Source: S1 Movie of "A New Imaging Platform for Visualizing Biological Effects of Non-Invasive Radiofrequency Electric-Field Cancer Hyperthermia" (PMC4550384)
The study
The authors fit a 13.56 MHz radiofrequency (RF) generator, which heats tissue with an electric field, to a confocal intravital microscope, and film surgically exposed tumours in living, anaesthetised mice.

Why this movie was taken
It shows three-channel imaging of one exposed 4T1 mouse mammary tumour in a nude mouse, before RF and then during RF of varying power, switched off at times to limit heating. A probe in the tumour records temperature, which is not shown in the movie. Panels, left to right: merge; FITC-dextran, injected to mark tumour vessels (green in the merge); Texas Red channel, the fluorescent (tdTomato) 4T1 tumour cells (red in the merge); Cy5 channel, DiD-stained red blood cells. The three single channels are in grey. The clock at the upper left of each panel runs from 0.002 to 48.116 min; the movie is time-compressed. There is a scale bar in each panel, but its value is hard to read.

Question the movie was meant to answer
Can vessels, tumour cells and red blood cells be imaged together during RF exposure, and do vessel structure and blood flow change or stay the same as the tumour is heated?

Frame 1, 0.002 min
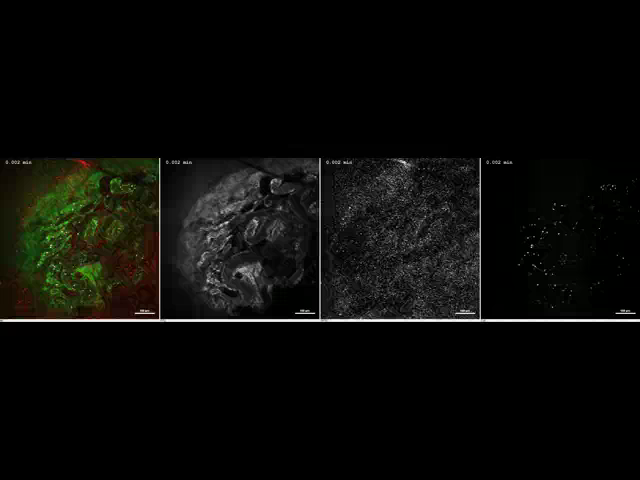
The 4T1 tumour is being fed here by a disordered vascular bed, at baseline before RF heating. FITC-dextran, which arrives with the plasma, is brightest in irregular patches near one tumour margin, where short, crooked vessels probably lie among tracer that has already leaked. Between the patches runs a broad, smooth, winding band, dimmer inside and thinly edged with dextran, probably a large vessel whose packed red cells absorb light or displace tracer. This fits what is known of tumours that grow quickly under VEGF: their vessels branch irregularly, have poor pericyte cover and leak. A diffuse dextran rim along the margin is probably also escaped tracer, although out-of-focus vessels would add to it.

DiD-stained red cells appear as scattered points, mostly within the dextran-rich region, so blood has reached these vessels. Only a small fraction of red cells is normally labelled, which lets single cells serve as flow tracers, but one frame cannot show whether they are moving or stuck. The tdTomato signal is grainy and spread across the field, too noisy to resolve tumour cells; one bright streak at the upper edge is of unclear nature.

Heating tests this system's balance. In other work mild warmth raises tumour flow and permeability, whereas stronger heating is followed by vascular damage and a fall in flow (PMC6356970). Vessel outline, dextran spread and red cell movement are therefore the readouts to follow.

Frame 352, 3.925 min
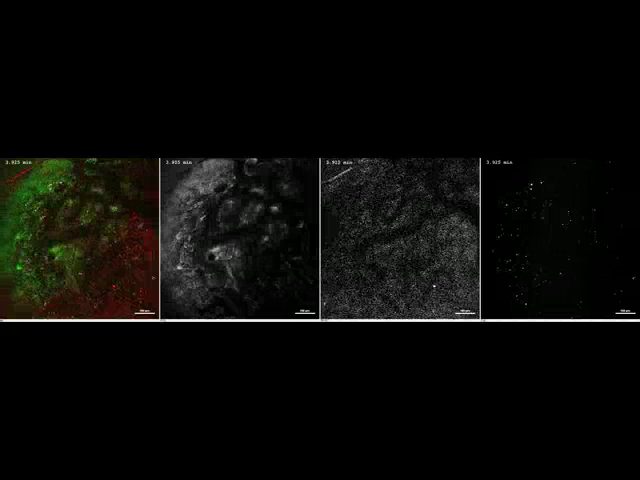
The vascular bed keeps its basic architecture over these four minutes, but the tissue moves under the objective. The dextran-filled inner bed fades at about 1.9 min, is crisp again by 2.1 min and stays so until about 3.5 min, and is faint once more now. The whole bed, including the round dextran-free spot in the bright inner region, has also shifted toward the margin side. Vessels that closed or emptied would be unlikely to reappear within seconds in the same arrangement, so the tumour is probably moving in and out of focus. In similar RF experiments breathing and heat expansion of the tissue both did this (PMC4927593). This dimming is not evidence of vascular shutdown, nor does it show new leakage.

DiD-labelled red cells flow through the bed. Even when the vessels are sharp and tissue shift is allowed for, the cells seen five seconds apart coincide no more often than cells seen a minute apart, so nearly all have been replaced. The tdTomato-channel streak moves farther than the vessels, so it is probably a separate surface structure rather than tumour cells. Whether RF is on yet cannot be told.

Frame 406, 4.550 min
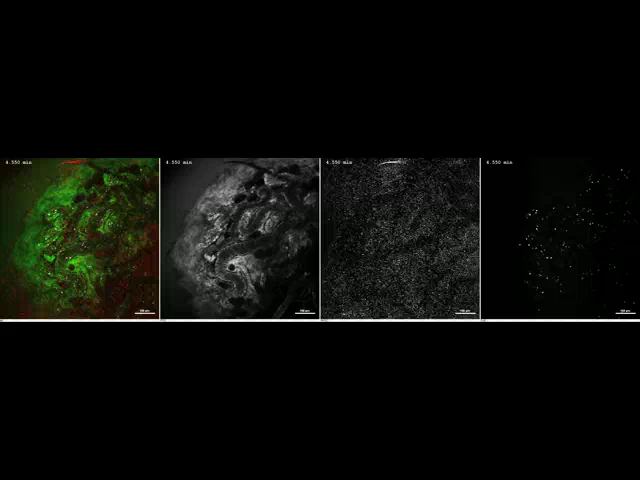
The tumour bed has slid back, away from its outer margin, and a vascular layer has come into sharp focus, with its architecture intact. Dextran signal in the deeper region nearly vanishes at about 4.0 min and partly returns within seconds, then the tissue moves and by 4.46 min the pattern is crisp. The same round dextran-free spot and neighbouring patches reappear, so a tissue or focus shift explains this better than a surge of perfusion or leakage.

The sharper view supports reading the smooth, winding bands with thin bright edges as larger vessels whose blood makes the lumen dim. Matching bands were dark in the tdTomato channel earlier, as expected where vessels displace or shade tumour cells. The dextran-rich patches between them would then hold tracer leaked into the interstitium. Cords of cells that exclude dextran remain possible.

DiD-labelled red cells shift with the bed and remain numerous, showing no obvious loss of blood content, though their flow speed cannot be read.

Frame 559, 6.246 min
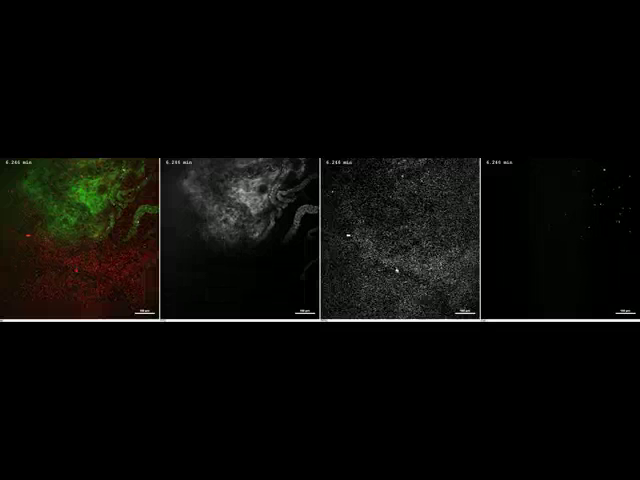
The tumour stays perfused and structurally steady until about 5.6 min. The round dextran-free spot and winding bands hardly move while the DiD-labelled red cells are almost wholly replaced between views five seconds apart. With tissue drift so small, this is good evidence that these vessels carry flow, though its speed cannot be read.

At 5.89 min dextran and red cell signals drop together in the inner bed while the margin stays bright. Both are back about five seconds later, so a focus change is likelier than vascular shutdown. By 6.25 min the bed has shifted by about half a field, bringing a neighbouring region into view, and the drop in red cells is not a loss of perfusion.

A tortuous vessel, faint earlier at the field's edge, now stands out, its lumen mottled with dextran, perhaps where red cells exclude tracer. It supports reading the dim bands as vessels outshone by leaked dextran. Grainy tdTomato signal is stronger where dextran and red cells are scarce, possibly tumour tissue with few perfused vessels in this plane.

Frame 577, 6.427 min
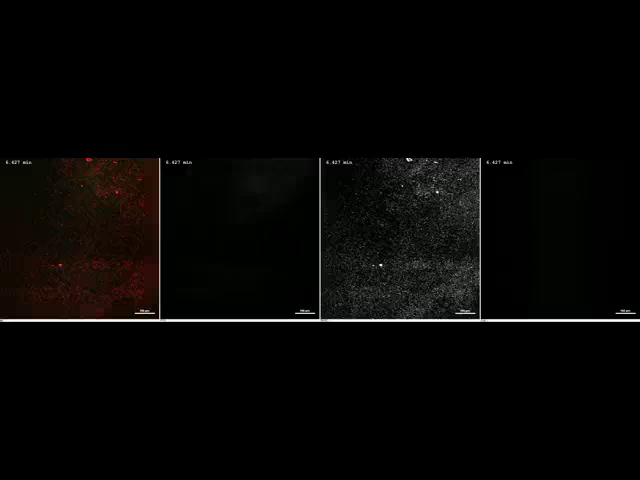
The tumour's vessels stay open and perfused until at least 6.33 min, then the tissue and the focal plane part company. Up to that point the tortuous vessel keeps its course and width, and the round dextran-free spot barely moves. The DiD-labelled red cells take up new positions around them, so blood is probably still flowing.

About six seconds later dextran is down to a faint smudge and no red cells are visible. Vascular collapse is a poor explanation: stalled red cells would remain as fixed points, and dextran already leaked into the interstitium could not clear so fast. The imaging plane has more likely left the vascular layer, through tissue movement or refocusing. Whether RF played any part cannot be told.

Different bright tdTomato-channel spots appear, perhaps tumour cells or surface debris at another depth. The grain persists without the vessels, so much of it may be detector noise, which weakens my earlier reading of it as poorly perfused tumour tissue.

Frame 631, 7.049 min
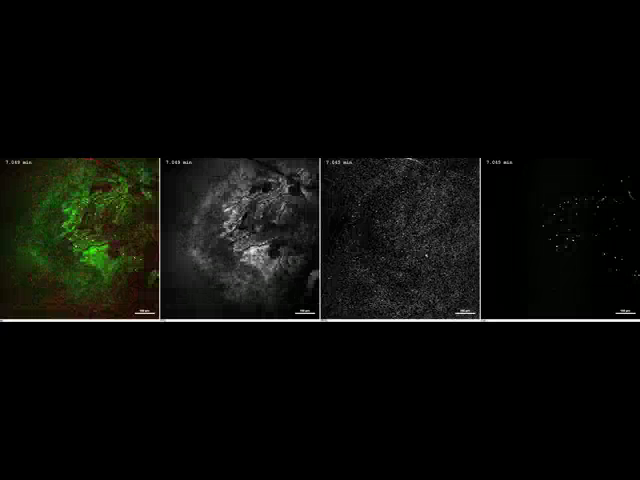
The tumour's vascular bed is intact and contains blood after the blackout, which supports a focus change over collapse. Until about 6.8 min only a weak, structureless dextran glow returns, with no DiD-labelled red cells. By 6.96 min the glow has widened, and about five seconds later winding dim bands, dextran-rich patches and a few dozen red cells appear together. Collapsed vessels would hardly refill with tracer and cells in such a step. Small labelled cells lose contrast sooner than broad dextran when defocused, so their absence did not mean bloodless vessels.

At 6.96 min the bright tdTomato-channel streak lies along a dark line in the dextran, and it is sharp while the vessels are blurred. It is probably a fibre or fold above the vascular layer that shades the tissue below, which strengthens the surface-structure reading.

The dextran haze around the bed could be leaked tracer or blur, and differing planes rule out measuring new leakage. One sharp view cannot confirm flow, or any RF effect.

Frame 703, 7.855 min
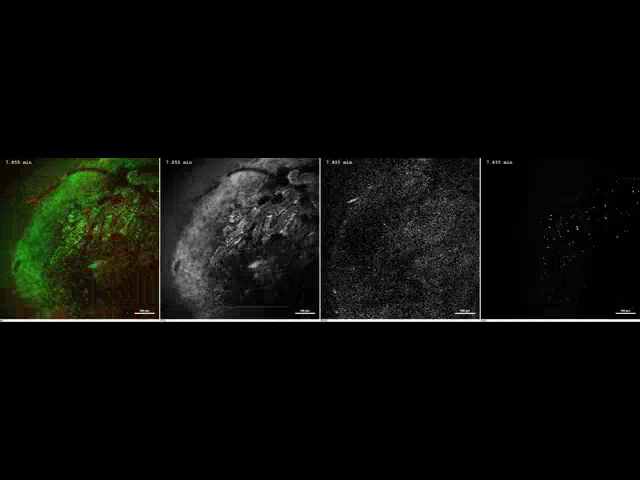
The tumour keeps its vessels and their blood through a second brief blackout. Dextran fades and DiD-labelled red cells vanish at about 7.14 min, yet five seconds later winding vessels and numerous red cells are back, and by 7.32 min so is the round dextran-free spot, again favouring a focus change over collapse.

As the bed slides inward, more of the dextran-rich rim outside the vessels is exposed, almost without red cells and brighter than in the first minutes. Its fine texture and sharp dark oval argue against mere blur, so it is probably leaked tracer in the marginal interstitium, although pooled surface fluid is possible. The rim has been there since the start. Its gain may mean further leakage, but the tissue and plane have shifted too much to say so, or to blame RF.

With the rim nearly still, at 7.67 min much of the upper inner bed dims while the lower part keeps its spot and a cluster of red cells. By 7.86 min the upper bed is crisp and the lower one dark. Red cells mostly follow the sharp area, which suggests a tilting or domed tissue surface crossing the focal plane rather than local stasis.

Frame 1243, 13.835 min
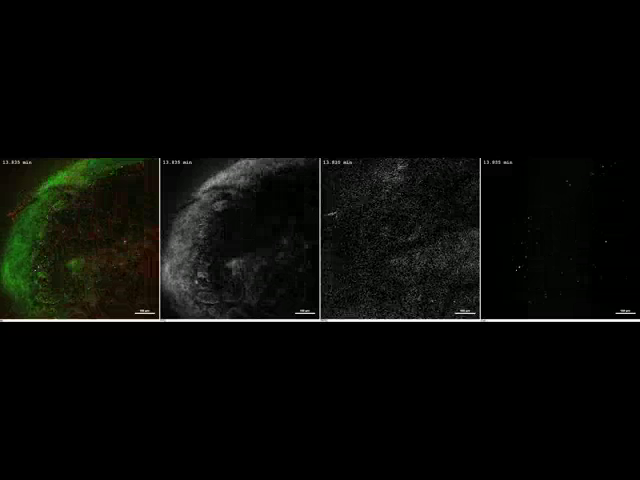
The tumour's main winding vessel stays open and keeps its course and width whenever it is in focus, so no marked dilation, constriction or collapse is evident. By 10.9 min its S-bend curves around the patch with the round dextran-free spot, and it looks much the same at 11.9 and 12.9 min. Its lumen, dim until 10.6 min, roughly doubles in dextran signal within about 25 seconds, as do neighbouring lumens, while the rim does not brighten. Fresh circulating tracer could do this, but round dark profiles some 60 µm wide, probably fat cells of the mammary pad, come into view with it, so a shallower focal plane is likelier. Thin dark lines bound the lumen, probably vessel wall or a perivascular sleeve, which strengthens the vessel reading over cell cords.

The rim's dextran peaks near 10.6 min and falls slightly by 13 min, so leakage is no longer outpacing its loss there. DiD-labelled red cells keep being replaced between views, consistent with flow, while the rim stays nearly free of them, as expected of leaked tracer. The inner bed darkens repeatedly after 13.2 min and few red cells remain now, but a similar loss at 10.2 min reversed with the anatomy intact, so defocus of a domed surface is likelier than shutdown. Any RF effect remains unresolved.

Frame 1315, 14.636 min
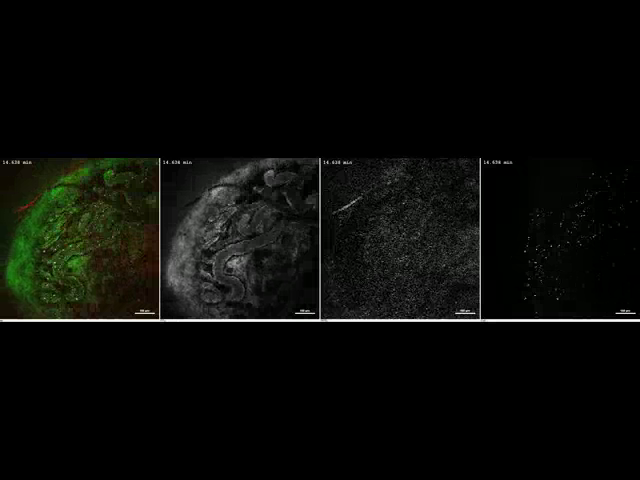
The tumour's inner bed was not shut down at 13.8 min: its vessels return with the same layout and with blood inside. Dextran detail reappears by 14.0 min, nearly vanishes about five seconds later, then recovers to a crisp view by 14.55 min, while the rim stays bright. Vessels are unlikely to close and refill that fast in an unchanged pattern, so the domed tissue is probably rocking through the focal plane, perhaps with breathing.

The S-bend vessel keeps its course and width. Its lumen goes from dim at 14.0 min to moderately bright at 14.55 min, so the lumen's earlier gain more likely reflects focal depth than extra circulating tracer. DiD-labelled red cells line this bend at 14.28 min and then occupy different positions, consistent with flow. Others overlie a dextran-filled, club-shaped profile near the upper margin, probably a vessel turning out of plane rather than a blind end. No dilation, collapse or new leakage is evident, and any RF effect remains unresolved.

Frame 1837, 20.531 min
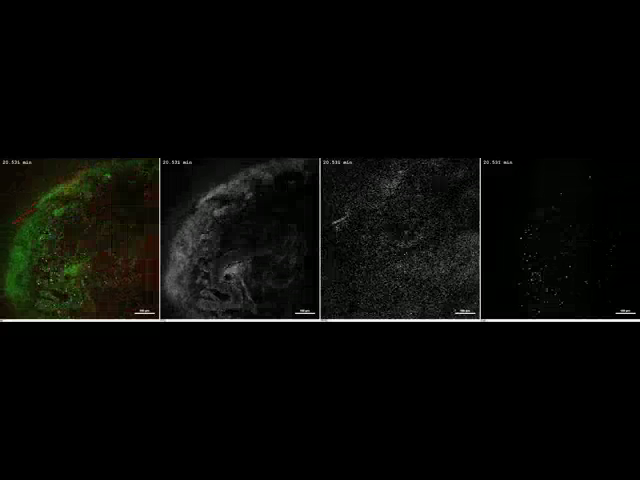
The tumour's main vessel holds its calibre and course for about four more minutes, so its structure shows no lasting response by 18.6 min, whatever RF has been applied. The S-bend looks alike at 14.6, 16.6 and 18.6 min, with dextran in its lumen and thin dark borders. DiD-labelled red cells are replaced between neighbouring views, consistent with flow.

The tissue around the vessels has begun to lose dextran. The rim and the bright patch beside the dextran-free spot both fade by about a fifth over this interval, while the main lumen holds its level. Clearance of leaked tracer would do this, and so would bleaching of tracer that sits still under the laser.

The dim phases are regional and point to tilting tissue. At 15.6 min the upper inner bed fades while the lower bend and dextran-free spot remain. At 19.6 min the reverse happens: the lower bed goes dark, yet the club-shaped vessel near the upper margin stays sharp, with red cells over it, and its hooked outline supports a vessel looping out of plane. Now the spot and part of the lower bed are back. The tdTomato-channel haze strengthens inside the darkened bed at 19.6 min, perhaps from tumour cells at another depth, but no cells are resolved.

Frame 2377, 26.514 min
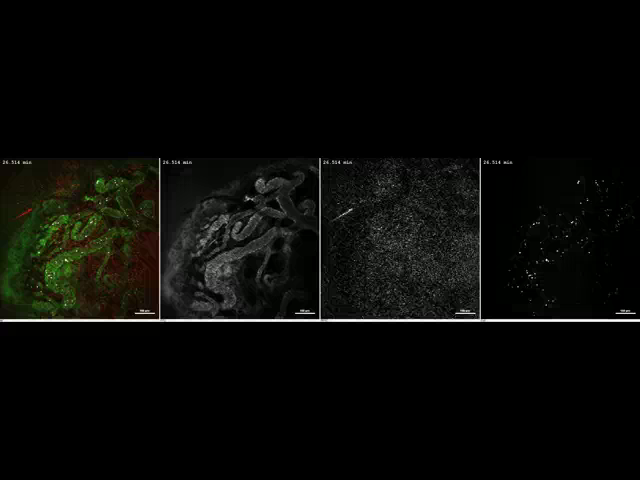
The tumour's vessels stay open as a connected network, and they now stand out because the tissue around them is losing dextran. The bed that looked dark is back within about ten seconds, its hairpin-shaped vessel lying beside the main winding vessel as before, both tracer-filled. Despite dimming at 23.5 min, the hairpin keeps its course and roughly its width to 26.5 min, so no marked dilation or collapse is evident. The club-shaped profile continues into a broad branching vessel, confirming that it is not a blind end.

At 26.5 min dextran fills smooth tubes separated by dark gaps. These are the same vessels that leaked tracer outshone earlier: the rim has fallen to less than half its peak and the patch beside the dextran-free spot to about half, while the main lumen is nearly unchanged. Leaked tracer is therefore probably clearing, or bleaching because it sits still, whereas flowing plasma keeps renewing the lumens. A shift in plane can add to this but would not spare the lumens so steadily.

DiD-labelled red cells follow the vessel courses and are replaced between views five seconds apart, consistent with flow. An RF effect cannot be assigned.

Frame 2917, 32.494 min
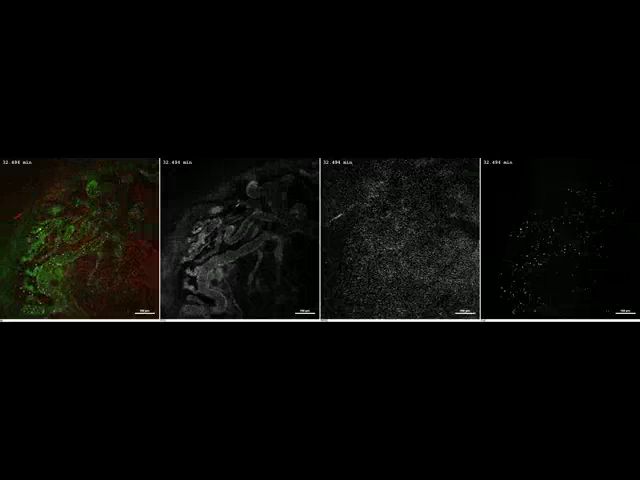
The tumour's vascular network stays open and keeps its layout for another six minutes. The hairpin and main winding vessel hold their course and roughly their calibre in the clear views at 26.5, 29.5 and 32.5 min, so no sustained dilation, constriction or collapse is evident. DiD-labelled red cells still pass through these vessels, with nearly all replaced between views five seconds apart, consistent with flow.

At 30.53 min the inner bed goes nearly dark while the lower bend, with its round dextran-free spot, stays visible. The hairpin is faintly back five seconds later and clear by 31.6 min. This again fits tilting tissue better than shutdown.

Dextran outside the vessels keeps falling, by about a third in the rim and a quarter in the patch since 26.5 min, while the lumens average the same. The vessels look dimmer now than at 26.5 min, but equally bright views came seconds before, so focal depth probably explains it rather than loss of plasma tracer. The fading surroundings give no sign of new leakage, and any RF effect remains unassigned.

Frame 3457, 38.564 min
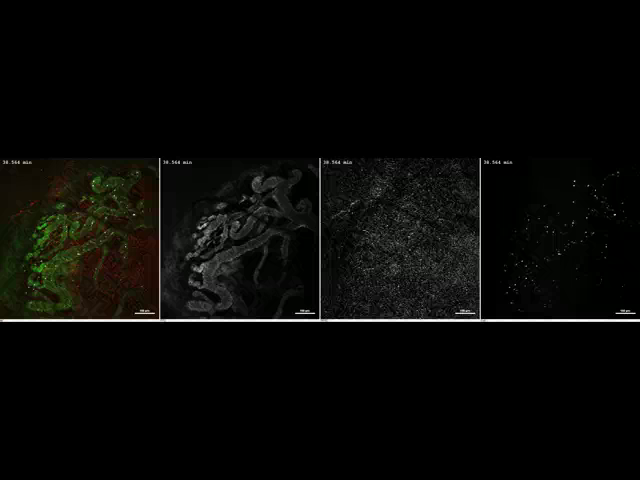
The tumour's vessels remain open and joined, with no marked change in calibre over these six minutes, and plasma tracer now outshines what is left outside them. From about 34 min the main lumen is as bright as the patch beside the dextran-free spot, which outshone it several-fold in the first minutes. The rim has faded to about a quarter of its peak. This suits leaked tracer clearing or bleaching while flow keeps the lumens supplied.

The broad branching vessel near the upper margin stands out, dextran-filled, and the hairpin and main vessel beside it keep their course. A slender side branch of the main vessel also persists, so even a small vessel has not visibly closed. The tissue slides by roughly 100 µm and back between 34 and 38 min without disturbing this layout. At 36.60 min the inner bed goes dark while the lower bend and its dextran-free spot remain, and the network is back five seconds later, again favouring tilting tissue over shutdown.

The lumens look even, with thin bright edges, perhaps a cell-poor plasma layer or tracer held at the endothelium. DiD-labelled red cells are replaced between views along these vessels, consistent with flow. An RF effect cannot be judged.

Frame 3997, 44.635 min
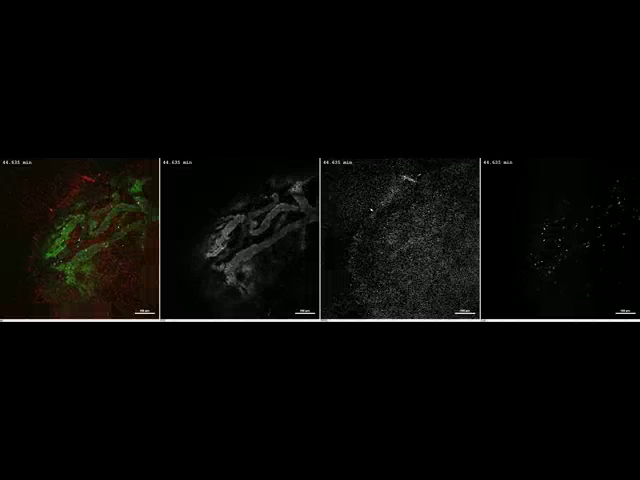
The tumour's larger vessels stay open and carry blood through these six minutes, but the bed shows its first signs of decline. One slender side branch is lost: it is visible in a shallow view at 40.5 min and a slightly deeper one at 40.7 min, then missing from about 41.4 min in either kind of view. Because both depths had shown it, closure or loss of its flow deserves weight, although depth could still explain it. The main vessel, ragged at 40.5 min, is whole again seconds later, yet in clear views at 42 to 44 min it measures about a tenth to a fifth narrower than at 36 to 38 min. A section cutting above its widest part could produce that, so constriction is not established.

DiD-labelled red cells are still mostly replaced between views up to about 44 min, so flow continues, but fewer are seen. The main vessel and hairpin vanish from view at 39.5 and 43.6 min and return with red cells, which fits tilting tissue.

Clumpy tdTomato signal, probably tumour cells, appears in the vessel-dark area at 39.5 min and again at 40.98 min, each time for only seconds, as deeper tissue crosses the plane. At 42.6 min the main lumen is mottled, perhaps by unlabelled red cells excluding dextran. No new leakage is evident, and no RF effect can be assigned.

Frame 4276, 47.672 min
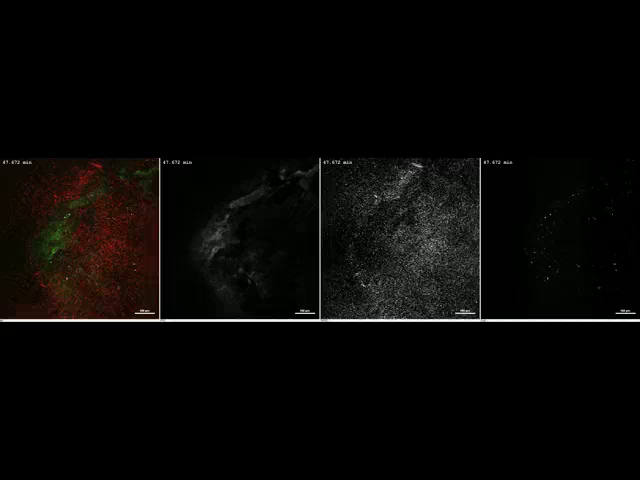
Blood flow through the tumour's visible vessels slows almost to a standstill in these three minutes. Until about 44 min nearly all DiD-labelled red cells were replaced between views five seconds apart. By 45.8 to 46.1 min about half stay in place or creep a short way along their vessel, and at 46.6 to 47.0 min 70 to 80 per cent do. Most cells seen at 47.0 min can still be matched at 47.5 min, after the tissue has moved away and back. The still tissue in these views makes the comparison fair, so this is stasis rather than a lucky overlap. Strong heating is known to cut tumour flow and stack red cells (PMC6356970), but failing circulation in the animal or pressure on the tissue could too, and RF timing is not shown.

The inner network also slips from view, and fewer red cells are seen. The vessel near the inner bed's margin is wide at 46.2 min, thin slivers at 46.7 min and broad again by 47.1 min, which suits a section grazing vessel edges better than constriction and reopening. Clumpy tdTomato signal fills the vessel-dark centre at 45.6 min and more strongly at 46.2 to 46.4 min, bordered by an arc of dextran and red cells, as if the section had passed beneath a domed vascular layer into tumour cells. A dextran haze covers the former bend; leakage and blur cannot be separated there.

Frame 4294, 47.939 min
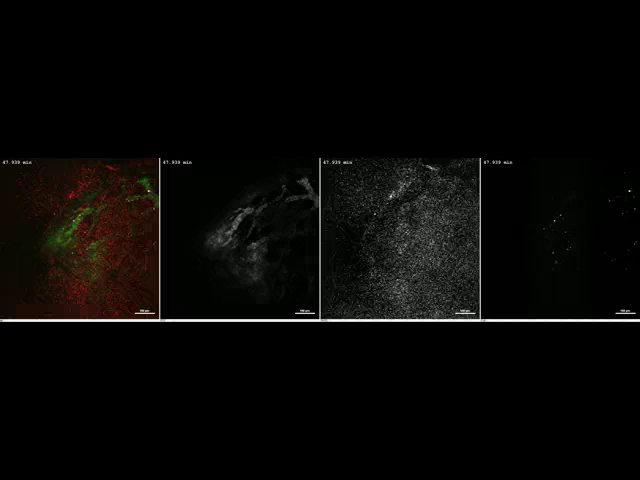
The tumour's vessels are still open and tracer-filled by 47.94 min, but the blood in them is probably still stalled. Two winding vessels near the margin and the broad branching vessel sharpen together as the tissue slides inward, and about half of the DiD-labelled red cells recorded in a matching view 20 seconds earlier can be found again in the same arrangement. That is well above the overlap seen while flow was brisk, and it argues for little or no movement, though the shifting plane hides some cells and exposes others. Part of the inner bed stays dark.

At 47.76 min, clumpy tdTomato signal fills the centre, and five seconds later it is gone. The dextran arc lies farther out while the tumour cells are visible, then returns. A deeper cut through a dome would produce this, exposing a tumour-cell core inside a wider vascular ring, though sideways movement may add to the shift.

The arc sits in nearly the same place at 47.67 and 47.85 min, with more red cells in focus along it at the later time. With the plane moving between these views, that gain does not show flow. No RF effect can be assigned.

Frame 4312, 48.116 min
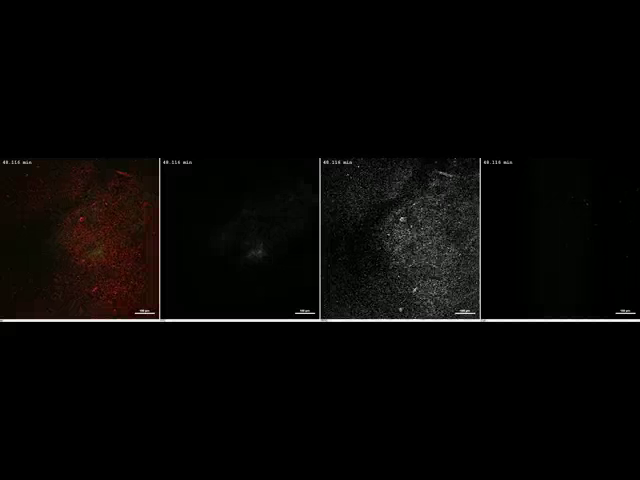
The tumour's vessels drop out of view in the last ten seconds, most likely because the optical section rises above them rather than because they empty. About five seconds after the sharp view, the marginal vessels and the broad branching vessel are faint ghosts. By 48.12 min only a small dextran patch near the lower bend remains, and almost no DiD-labelled red cells. Cells that had lain stalled in these vessels would hardly leave within seconds, so the plane has probably moved off them.

The signal shrinks from the margin toward a central patch, as expected if the plane leaves through the top of a dome; at 47.76 min the arc widened instead, suggesting a deeper cut. A small ring and rods appear in the tdTomato channel, probably superficial cells or debris, which also fits a shallower plane.

The movie therefore ends without a final vessel view. The larger vessels kept their layout up to 47.94 min, but whether the stalled blood moves again, and whether RF stopped it, remain unresolved.

